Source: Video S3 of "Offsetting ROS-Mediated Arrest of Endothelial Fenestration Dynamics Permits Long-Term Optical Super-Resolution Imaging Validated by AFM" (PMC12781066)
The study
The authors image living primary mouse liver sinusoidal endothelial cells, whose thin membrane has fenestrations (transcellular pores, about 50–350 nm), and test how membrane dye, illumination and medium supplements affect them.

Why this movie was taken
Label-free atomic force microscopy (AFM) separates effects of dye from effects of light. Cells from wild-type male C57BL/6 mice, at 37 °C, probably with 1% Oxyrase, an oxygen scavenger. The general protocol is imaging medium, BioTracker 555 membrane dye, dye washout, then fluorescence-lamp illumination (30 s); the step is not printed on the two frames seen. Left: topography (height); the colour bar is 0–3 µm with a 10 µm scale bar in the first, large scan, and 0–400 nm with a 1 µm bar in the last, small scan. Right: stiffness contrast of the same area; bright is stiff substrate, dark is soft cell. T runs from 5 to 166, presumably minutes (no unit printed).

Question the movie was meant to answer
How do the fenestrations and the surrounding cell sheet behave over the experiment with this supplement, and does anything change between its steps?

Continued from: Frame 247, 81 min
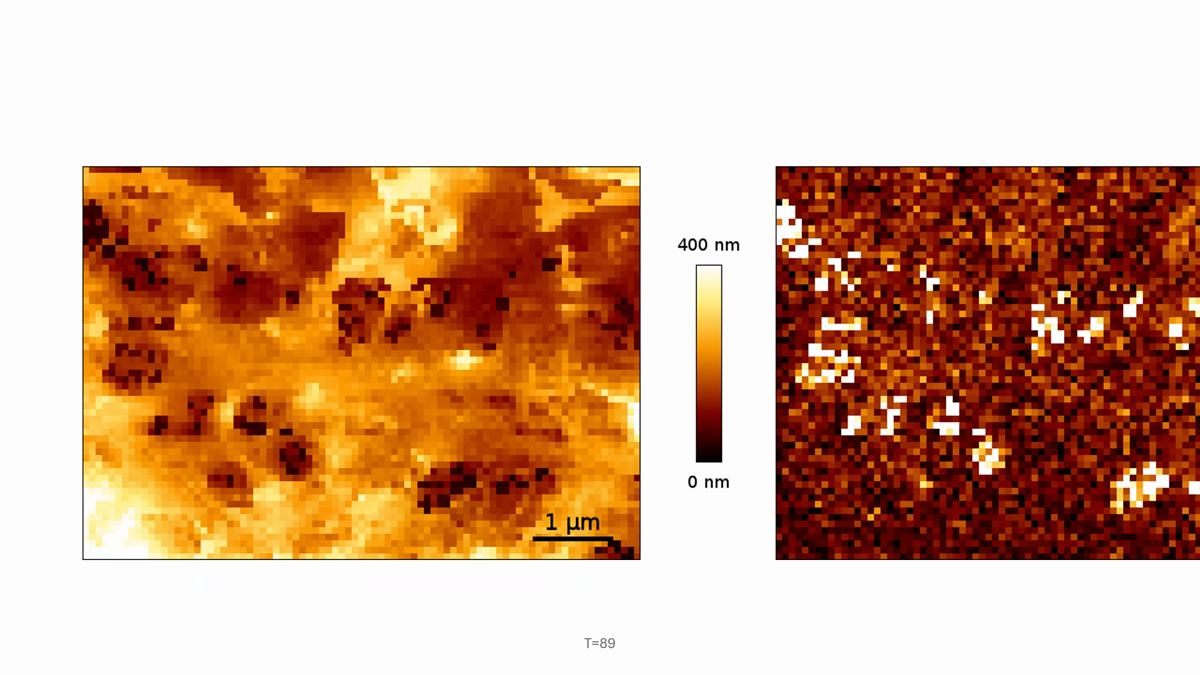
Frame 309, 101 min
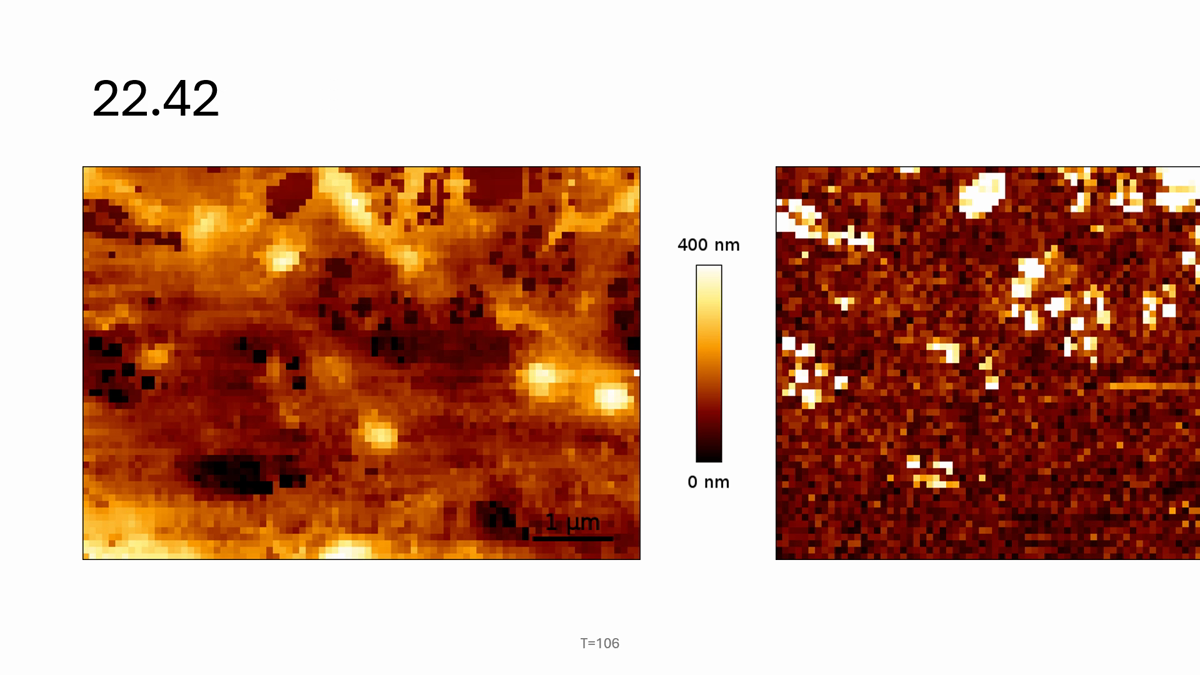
During the rinse the cells more than double their fenestrated area, and after the lamp part of it is lost. From T=89 to T=100 stiff floor rises from about 5% to 12% of the mapped area: small sieve plates below the thick ridge grow into a broad band full of pores, and scattered clusters nearer the thicker cytoplasm give way to one plate about 1.4 µm wide. Pores can thus form again in cells whose dye has been removed, probably as actin remodels and cytoplasm withdraws from the plates, although this field does not match the one that lost them at T=67.

Between T=95 and T=97 a round gap about 0.9 µm wide appears where a pitted area lay between ridges. Its floor is uniformly stiff, so the membrane there has probably given way, perhaps by pore fusion; this is before the lamp. It is largest at T=98 and slightly smaller at T=100.

Illumination falls between T=100 and T=106. In the first scan afterwards pores are fewer and patchier, stiff floor is down to about 7%, and a smaller oval gap, about 0.6 µm, lies near the site of the round one, perhaps the same one partly resealed. The darkest depression keeps only a few stiff specks. The lower cytoplasm may be a height offset. The loss fits a response to light, but the pattern shifted too much in six unscanned minutes to exclude turnover.

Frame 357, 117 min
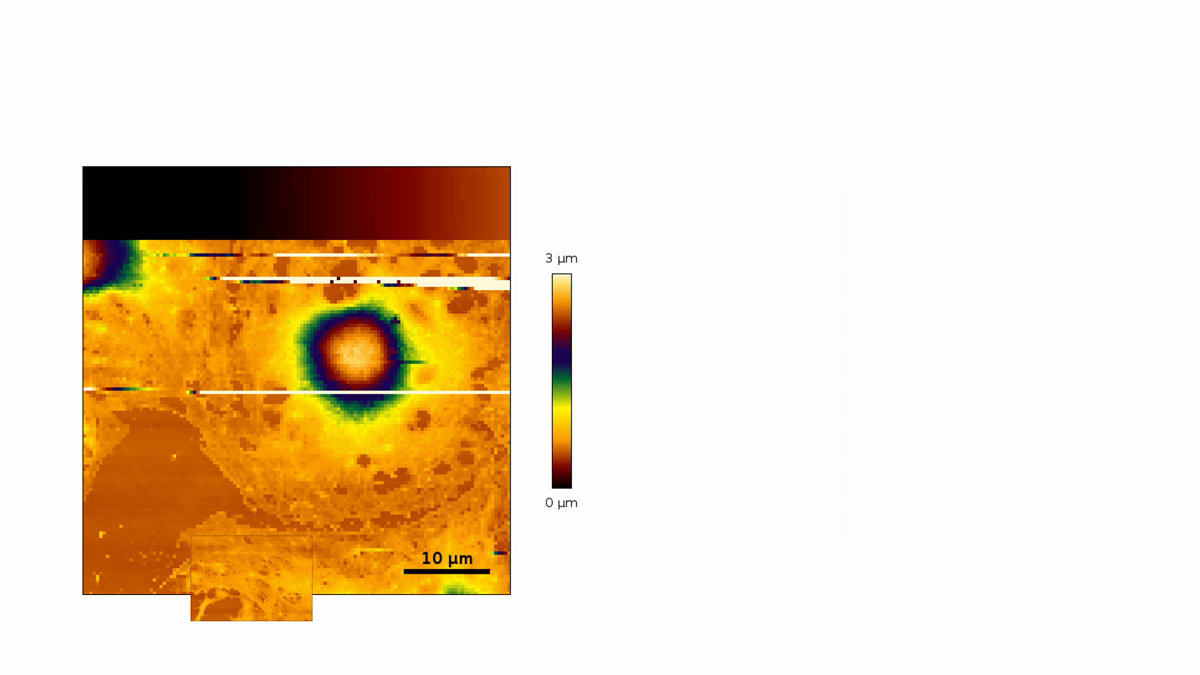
In the minutes after illumination the cells remodel unevenly: pores thin out across the middle of the scanned periphery while gaps open or widen at its edges. Between T=106 and T=112 the central plate loses many of its stiff specks, and the oval gap shrinks, perhaps resealing. Nearby, a perforated plate gives way to a smooth, stiff-floored opening over 1 µm wide, probably by pore fusion or failure of the thin bridges; the field drifts very little, so most of it opened here. A second low opening enters at the neighbouring edge from T=110–112, outside the stiffness map. From T=112 the pattern is almost steady, and at T=115 soft strands still cross the stiff gap. An elongated plate nearer the thick cytoplasm stays open throughout. The cytoplasm's apparent rise is partly levelling, because the pore floors rise too.

Gaps also opened before the lamp, at T=36 and T=97, so their timing here suggests a light effect without proving one.

The new overview shows a cell still spread around a dome about 12 µm wide and nearly 3 µm high. Many low, rounded areas ring it, probably plates or gaps. Beside it lies a flat, apparently bare region roughly 20 µm across, but without a clear match to the first overview, retraction cannot be claimed.

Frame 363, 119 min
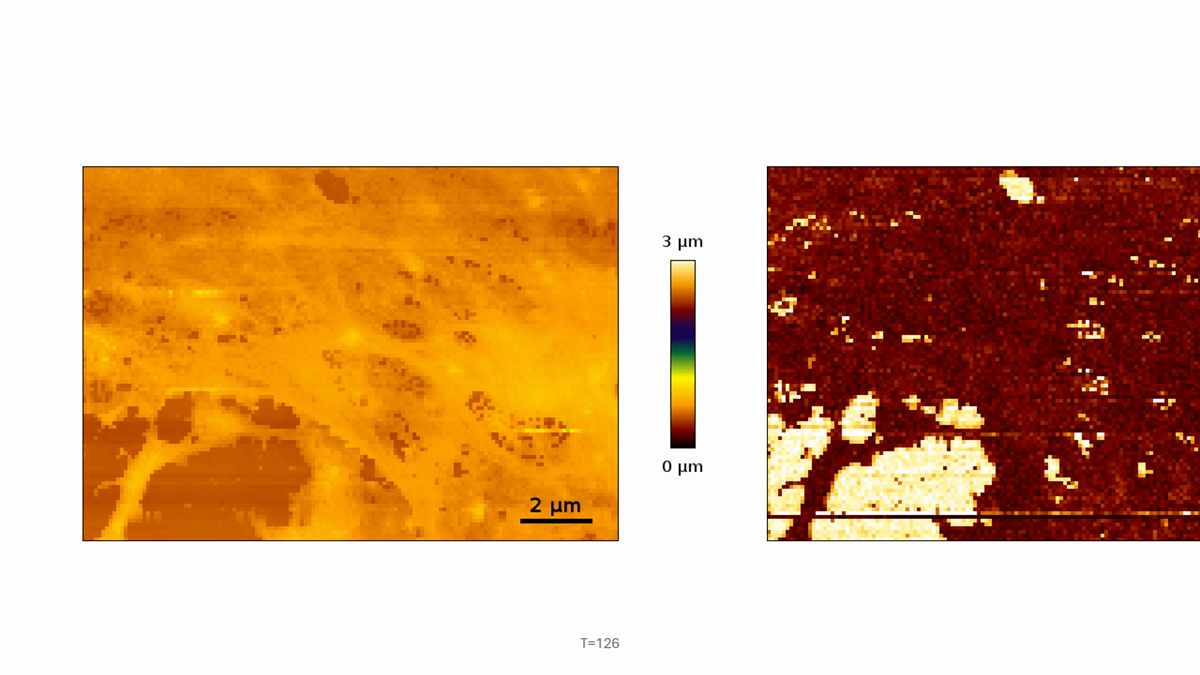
The cells still carry open fenestrations at T=126, alongside gaps far too large to be pores. This 15 × 10 µm scan appears to be the one already inset in the overview, so the match between them is not evidence of stability.

Across the thin periphery, oval plates about 1–1.5 µm long hold clustered pits. Several coincide with stiff specks, so the tip reaches substrate through them and at least some pores are open. Toward the bare region, a gap about 5 µm wide is uniformly stiff, with smaller rounded gaps along its margin. Soft cytoplasm survives between them as an arching strand under 1 µm wide. This scalloped edge could arise as plates perforate and fuse while the margin withdraws, leaving tethers, but incomplete spreading or an old cell border would look similar.

With no earlier scan clearly matching this area, neither retraction nor a dye or light effect can be claimed.

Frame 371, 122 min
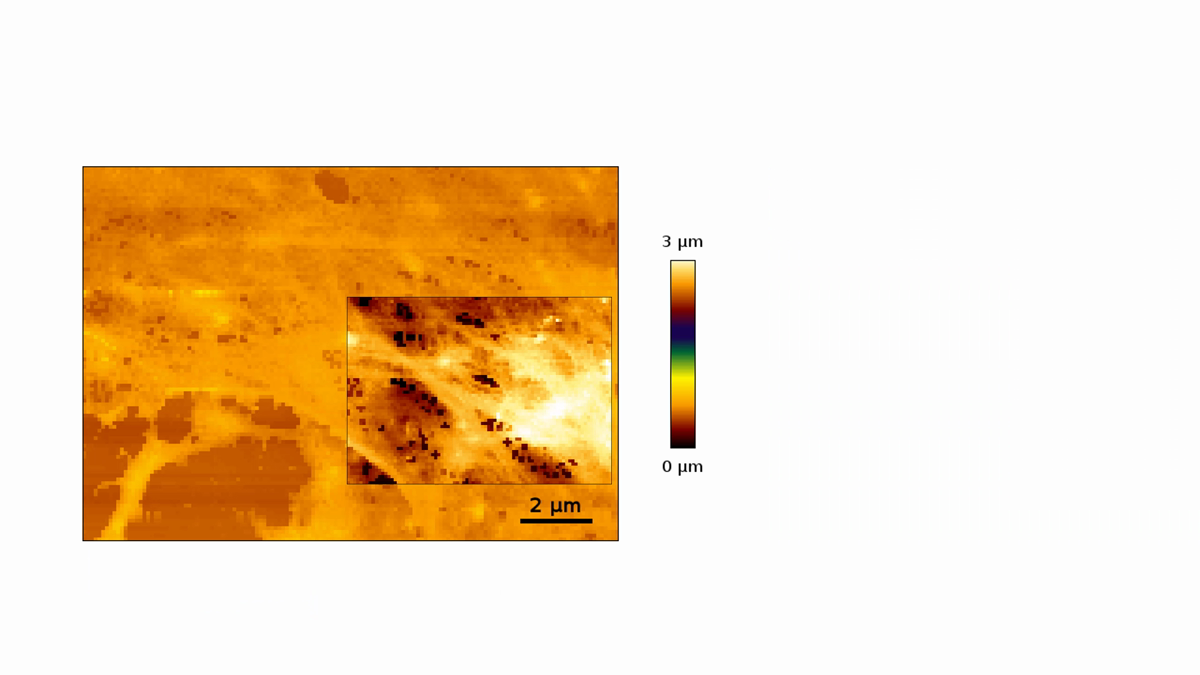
The sieve plates largely persist into this next scan, about 7 × 5 µm, placed where the thin periphery meets thicker cytoplasm and away from the large gap. Several plates seen at T=126 have recognisable counterparts, including the elongated one, roughly 2 µm long, along the foot of the thick cytoplasm. They are offset by about half a micrometre, which drift or scan placement explains as well as movement of the cell. Within the plates, small deep pits lie in clusters and rows between thin bridges of cytoplasm, so the fenestrated architecture has not collapsed here.

The thick region has almost no pits, again as expected where the two membranes lie far apart. Oblique ridges separate the plates and probably carry supporting actin.

The stronger relief most likely reflects a narrower height scale than the printed 3 µm bar. Points lie about 80 nm apart, fine enough to show single pits, but with no stiffness map open pores cannot be confirmed or counted, and no opening or closing can be claimed.

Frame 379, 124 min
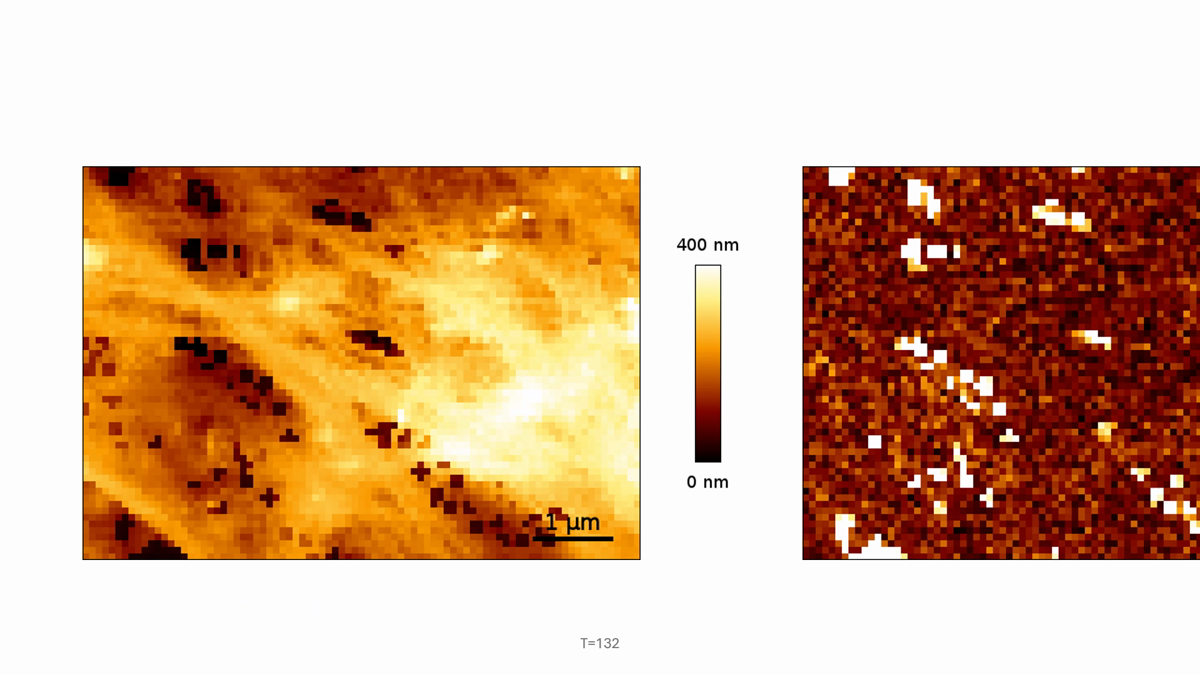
The cells keep open fenestrations at T=132, about half an hour after the lamp. This is the scan previously inset, so the identical pattern is not evidence of stability, but its stiffness map settles the question left open. Most deep pits coincide with stiff specks, so they are true pores reaching substrate, in the plate between the oblique ridges and along the foot of the thick cytoplasm. A few shallow pits at the edge away from the thick cytoplasm read soft or intermediate; these may be closing or forming pores, or openings too narrow for the tip.

Some openings are slits about 0.4–0.7 µm long, roughly parallel to the ridges. They exceed a single fenestration, so neighbouring pores have probably fused, or the bridges between them are too thin to resolve. Tension along actin-supported ridges could elongate them, but this is a guess. The stiff corner patch may be a larger gap, cut off here.

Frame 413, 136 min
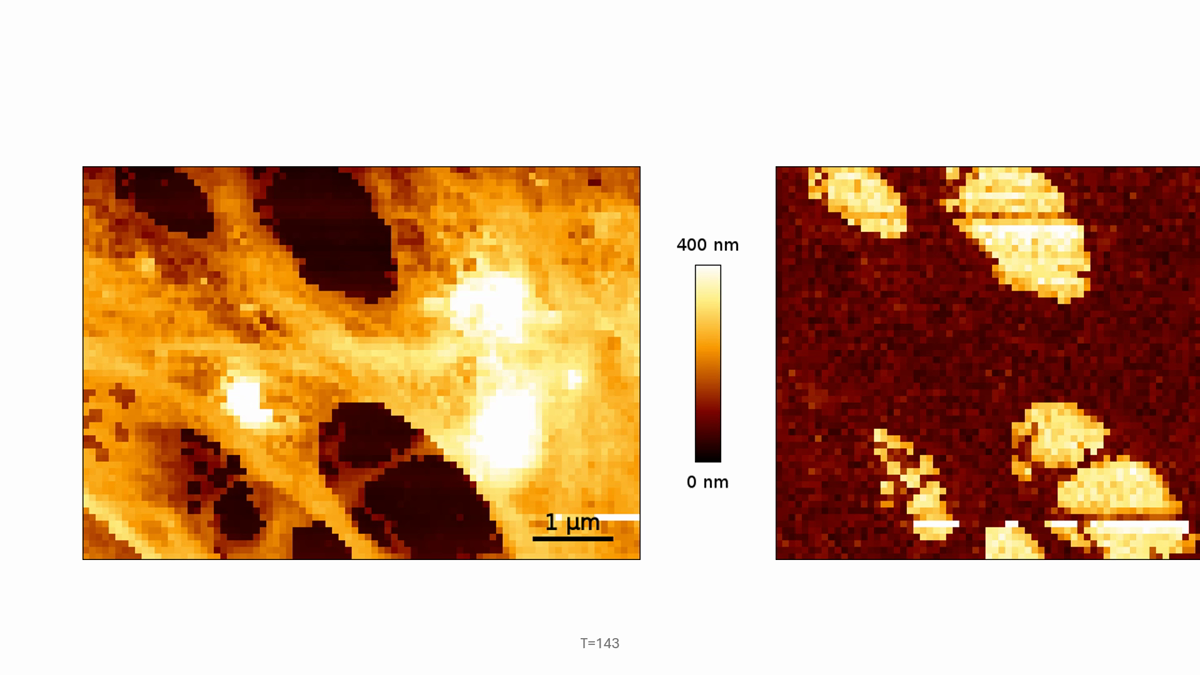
About half an hour after the lamp, openings in the periphery widen into gaps: the cytoplasm around them is failing or withdrawing, not just turning over. A small hole at the scan edge at T=133 grows to over 0.5 µm by T=135. By T=137 two gaps, each up to about 0.8 µm, open onto uniformly stiff substrate, and the slit on the other side of the ridge, near the thick cytoplasm, begins to swell. At T=138 that slit is a smooth oval gap about 0.6 µm wide, while the plate along the foot of the thick cytoplasm is still divided into pits.

At T=143 gaps of about 1–2 µm occupy the approximate sites of the slit, of the foot plate and of pore clusters across the ridges. The first two lie side by side, divided by a strand about 0.2 µm wide, so the strand is probably cytoplasm left between two openings that grew toward each other. For the slit the widening itself is seen; for the foot plate the five unscanned minutes hide whether its pores fused, probably under actin tension. One plate keeps its pits beside a hole that looks smaller than at T=138, so not every gap grows. The ridges survive, and the sheet is perforated but not detached.

New mounds above 400 nm could be withdrawn cytoplasm or blebs. In other work oxidants and free radicals open such gaps in these cells [PMC8473804], so a late light effect is plausible, but repeated scanning of this field could also contribute.

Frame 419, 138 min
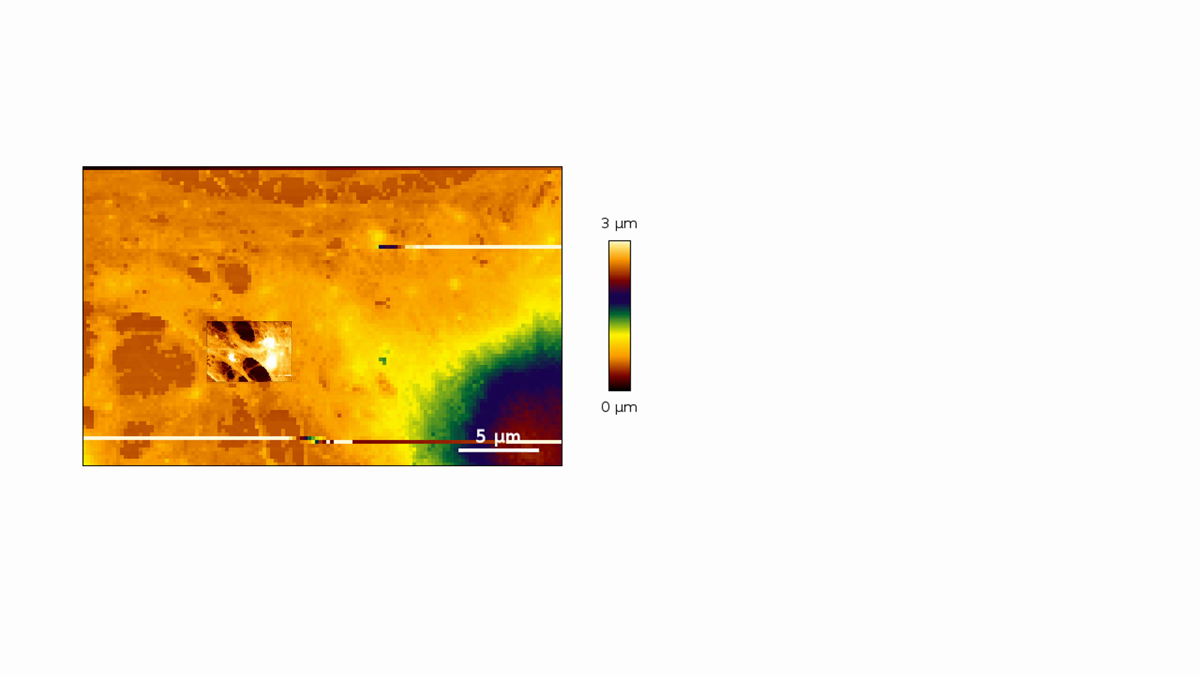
The cell remains spread, and the large gaps seen at T=143 now look like part of a wider perforated periphery rather than one isolated failure. The inset is that same fine scan, so its sameness says nothing about stability. Around it, this 30 × 19 µm topography shows flat, low patches, mostly 1–3 µm across and one about 5 µm wide, perhaps the large gap mapped at T=126. They lie chiefly in the thin periphery away from the cell body, where pores had crowded and bridges were slender, while cytoplasm toward the dome, which reaches about 2 µm at the scan edge, is mostly continuous. The long low band beyond may mark a cell margin.

Fusion of pores could produce this pattern, but without a stiffness map or a clearly matched overview, bare substrate, new opening and retraction remain unproven.

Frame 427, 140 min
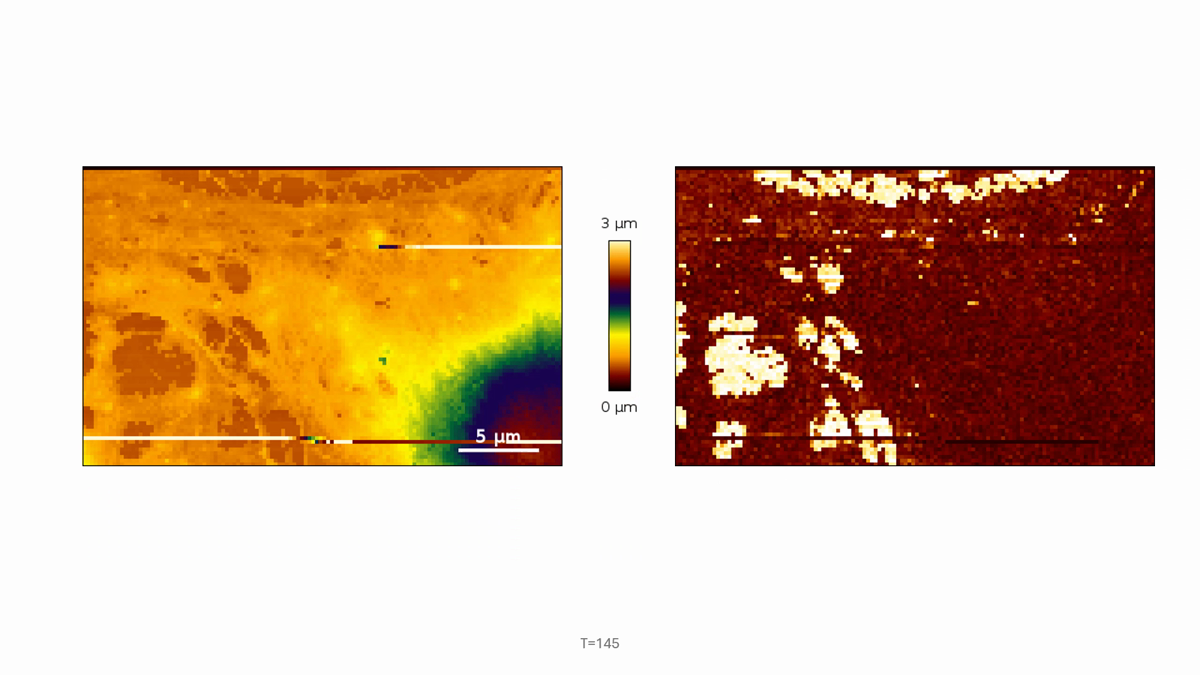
The cell is perforated by true gaps in its thin periphery, while the cytoplasm toward the dome stays intact. The topography is the scan just shown, so its sameness says nothing about stability, but its stiffness map settles what was left unproven: the low patches, mostly 1–3 µm across, are stiff throughout and expose bare substrate. With the inset gone, the gaps of T=143 can be recognised, including the pair divided by a strand, so they are real openings that are still there at T=145. If the 5 µm gap is the one seen at T=126, it has not clearly widened, so the newer failure is probably in the former sieve plates nearer the cell body.

Around the finely scanned site, several elongated gaps are divided by soft strands, consistent with pores having fused while thicker, probably actin-supported ridges held. The soft line crossing the lowest gaps is a scan fault, not a bridge. The long low band is largely stiff too, so it is probably a cell margin.

Isolated stiff specks beside that band may be surviving pores, but points about 0.23 µm apart cannot resolve them. The gaps are shown some 40 minutes after the lamp, but similar patches outside the finely scanned site have no earlier matching scan, so their cause and timing remain open.

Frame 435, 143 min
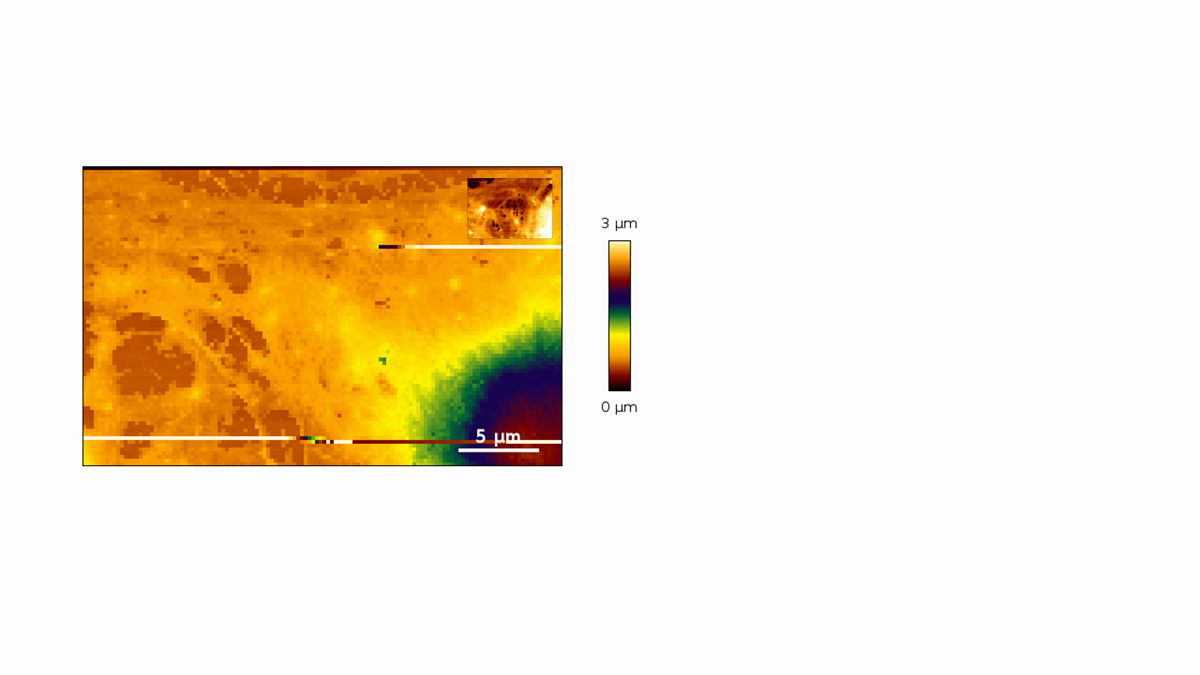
The cell probably still keeps fenestrated cytoplasm on a different side of its body, away from the large gaps. The overview is unchanged because it is the same scan, so it says nothing about stability; what is new is a fine scan, inset over the thin periphery between the long low band and the dome.

There, small dark pits cluster between curved ridges of cytoplasm, the pattern of sieve plates seen earlier. They lie near where the last stiffness map showed isolated stiff specks, which supports my suggestion that those specks are surviving pores. The low corner nearest the band may be the end of that margin gap, while the raised corner toward the dome is thicker cytoplasm.

If so, pore failure is uneven within the cell, perhaps because local actin support or tension differs. Without a matching stiffness map or an earlier fine scan here, open pores and their history remain unproven.

